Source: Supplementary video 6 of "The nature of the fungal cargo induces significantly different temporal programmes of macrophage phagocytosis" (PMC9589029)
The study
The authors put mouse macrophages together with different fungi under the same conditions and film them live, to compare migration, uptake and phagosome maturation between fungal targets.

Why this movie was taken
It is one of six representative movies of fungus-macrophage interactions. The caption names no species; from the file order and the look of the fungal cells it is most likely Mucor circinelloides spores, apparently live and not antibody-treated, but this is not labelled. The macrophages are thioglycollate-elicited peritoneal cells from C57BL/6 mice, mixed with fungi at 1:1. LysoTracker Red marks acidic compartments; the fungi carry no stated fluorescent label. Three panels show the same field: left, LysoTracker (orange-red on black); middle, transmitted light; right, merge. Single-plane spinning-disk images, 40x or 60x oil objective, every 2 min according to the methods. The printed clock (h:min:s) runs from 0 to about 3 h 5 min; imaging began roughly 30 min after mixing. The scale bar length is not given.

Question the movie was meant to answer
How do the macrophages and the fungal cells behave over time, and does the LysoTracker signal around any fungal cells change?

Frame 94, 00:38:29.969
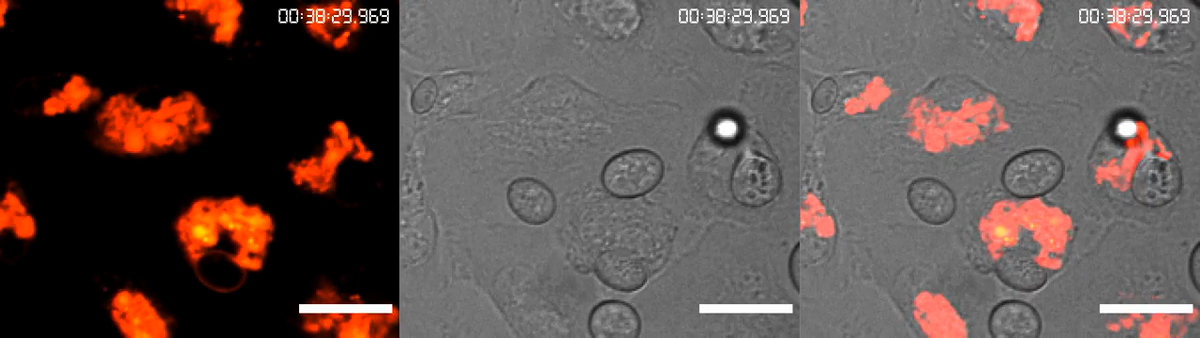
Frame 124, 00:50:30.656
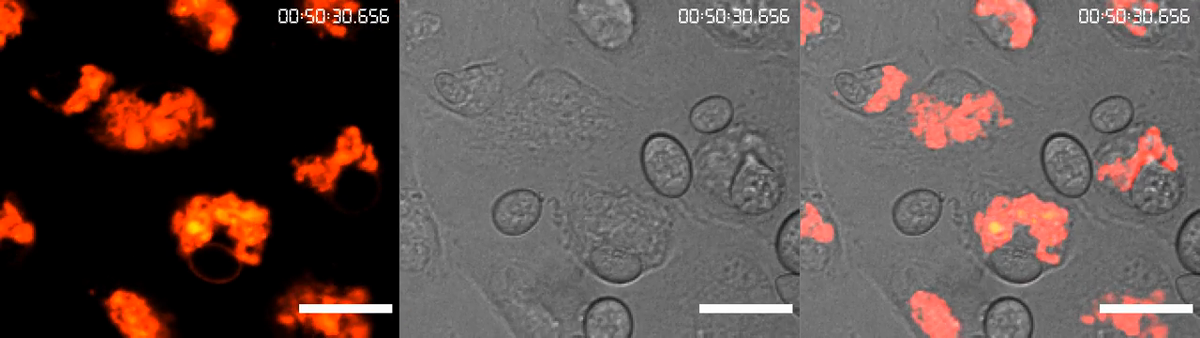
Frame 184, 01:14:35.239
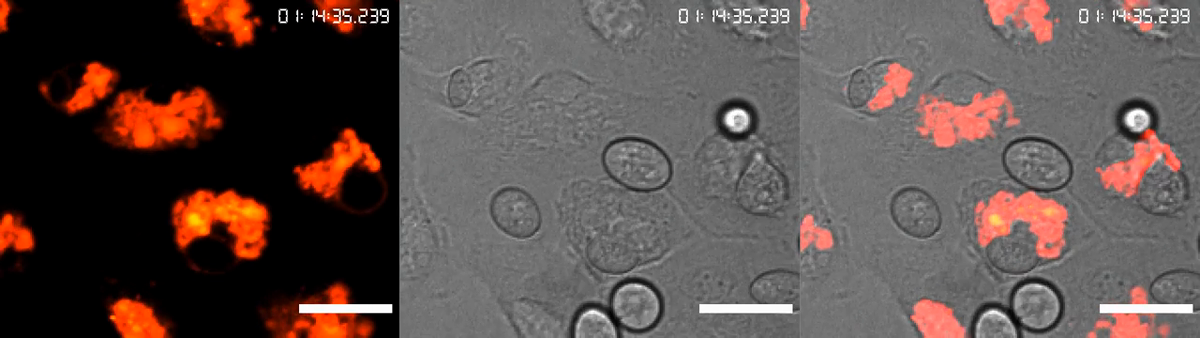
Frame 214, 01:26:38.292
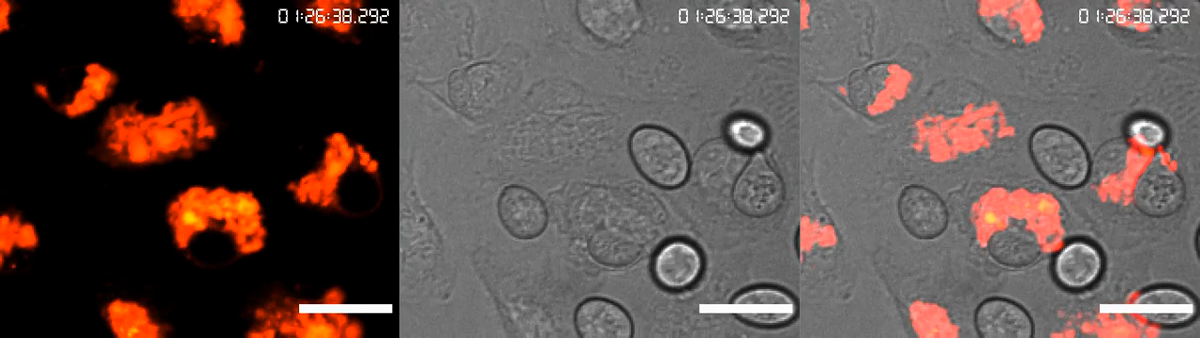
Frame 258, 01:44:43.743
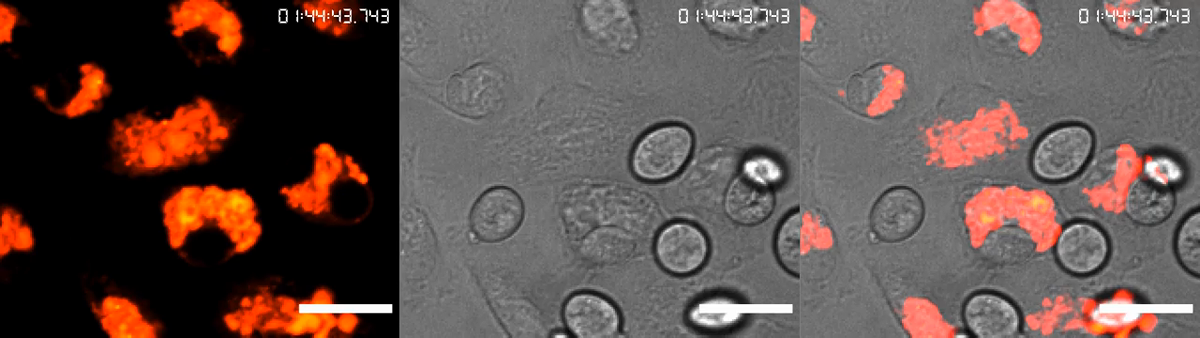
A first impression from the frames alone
Free spores swell about twofold in outline while the two retained cells do not. Seen: the large and tiny-knobbed free spores round up and, by the outline estimates in my notes, roughly double in area. The granular cell's body changes by about a tenth and the upper-left spore shows no clear enlargement. Established: other work reports that macrophages can stop swelling of ingested Mucor spores. Inference: enclosure may impose arrest within the same medium and field. A weak LysoTracker rim would then coexist with growth restriction, so strong visible acidification would not be needed. With two retained cells, prior inactivity or selective uptake of dormant cells explains it equally well.

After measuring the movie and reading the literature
Engulfed Mucor spores stop swelling; free ones grow
In one three-hour movie, all five mould spores that could be followed outside mouse immune cells kept swelling, while three held inside immune cells stayed almost the same size, an effect the same laboratory measured and published in 2023.

Cause cannot be tested in this movie: no spore is seen before and after uptake, and there is no viability marker or killed control. What can be tested is size.

Mucor spores normally swell and round up before they germinate. In this one field, five of five free spores that I could follow grew, and three of three cells held by macrophages hardly did. The large free spore rose from 1703 to 3726 square pixels, the knobbed one from 1552 to 2750, and the small perched one about doubled, with noisy tracing. A budded and a round spore, followed for shorter times, grew 1.28-fold and 1.13-fold. As slopes, free spores gained 16 to 26% of mean area per hour. The retained cells gained 0.4, 2.5 and 1.4%. The third retained cell, in the central macrophage, was not counted by the first reader.

Some measurements go against a clean reading. The granular cell's slope is small but above zero, so full arrest is not shown for it. If leaked or occluded fits are kept, the retained slopes become 8.4, 5.0 and 1.4% per hour with wide ranges, so the near-flat result rests on removing failed fits by eye. Those failures are visible on the overlays, and by eye the upper-left spore keeps its shape to the end. Thick defocus rims may also inflate late free spores.

Retained cells carry a LysoTracker rim with a dark interior, covering 62 to 100% of the outline; free spores have a median rim of zero, though the perched spore picks up signal by overlap. This supports enclosure, without measuring pH. The perched spore touches a macrophage and still doubles, so contact alone does not seem to stop growth, from one case.

Dormant spores could explain three cells. The same group's later paper, PMC10849972, answers that: with 50 spores per condition, early internalized Mucor spores grew 0.7% in major axis against 47% for free ones, and spores taken up late stopped swelling after entry. It leaves the mechanism open. Source Fig. 9 shows equal uptake of live and heat-killed Mucor, which gives no support to selection of inactive spores.

The apparent A. fumigatus movie shows a rough, unpaired version of the contrast; videos 1 to 4 cannot test it. The source paper mentions spore swelling, but none of its Mucor figures plots spore size.

The observation is real and its reading sound, but already published with far better numbers. Mechanism, including any need for acidification, remains untested here.

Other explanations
1. Retained cells already dormant or dead, or selectively taken up: about 8%. For: no uptake event seen, no viability marker; 3 retained cells cannot exclude it. Against: 0 of 5 tracked free spores failed to grow; spores ingested late stop after entry in PMC10849972; Fig. 9 shows no difference in uptake of live and heat-killed Mucor.
2. Focus or fitting artefact: about 3%. For: dark rims late on; the retained result depends on removing failed fits. Against: smooth growth for 3 h, and 22-26%/h in all three long tracks with no fit removed after time point 8.
3. Retained cells had reached a size limit: about 1%. Against: the upper-left spore, about 590 px2, is smaller than all tracked free spores, and the large free spore passes 3700 px2.
4. The granular or central object is not an ingested spore (damaged cell, nucleus): about 10-15% each, inferred and separate from the shares above. Against: a near-complete rim round a dark interior and a sharp outline. If both were wrong, one retained spore would remain.

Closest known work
Nearest: PMC10849972 (opened; overlapping authors, 2023). Same: M. circinelloides CBS 277.49, the strain of the source paper, thioglycollate-elicited macrophages, LysoTracker, 1:1, 2-min movies; swelling of internalized Mucor spores stops while free ones swell; A. fumigatus +11% inside against +67% outside. Differs: 50 spores per condition in three repeats, against 3 and 5 here. Left as new: nothing firm; only that three arrested cells show a thin LysoTracker rim, which is not a pH measurement.
PMC6102248 (passages opened): Rhizopus conidia stay unswollen in macrophages, with phagosome maturation arrest; other genus.
PMC6428757 (only abstract opening): Mucor germinates inside phagosomes, a contrasting result.
PMC7344864 (only abstract opening): review of Mucorales surviving in macrophages.

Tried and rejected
- Automatic tracking of the budded spore swapped to the knobbed spore; redone from hand seeds.
- Lower-right spore and early budded cell: cut by the scale bar or frame edge, dropped; the lower-right fits even fall from 3220 to 2555 px2 as the outline is cut.
- Leaked or occluded retained fits dropped by eye; slopes with all fits kept are given.
- LysoTracker rim as a clean marker of enclosure: weakened by overlap at the perched spore.
- Failed A. fumigatus fit (330 px2): disregarded.
- Micrometres: scale bar length not given.

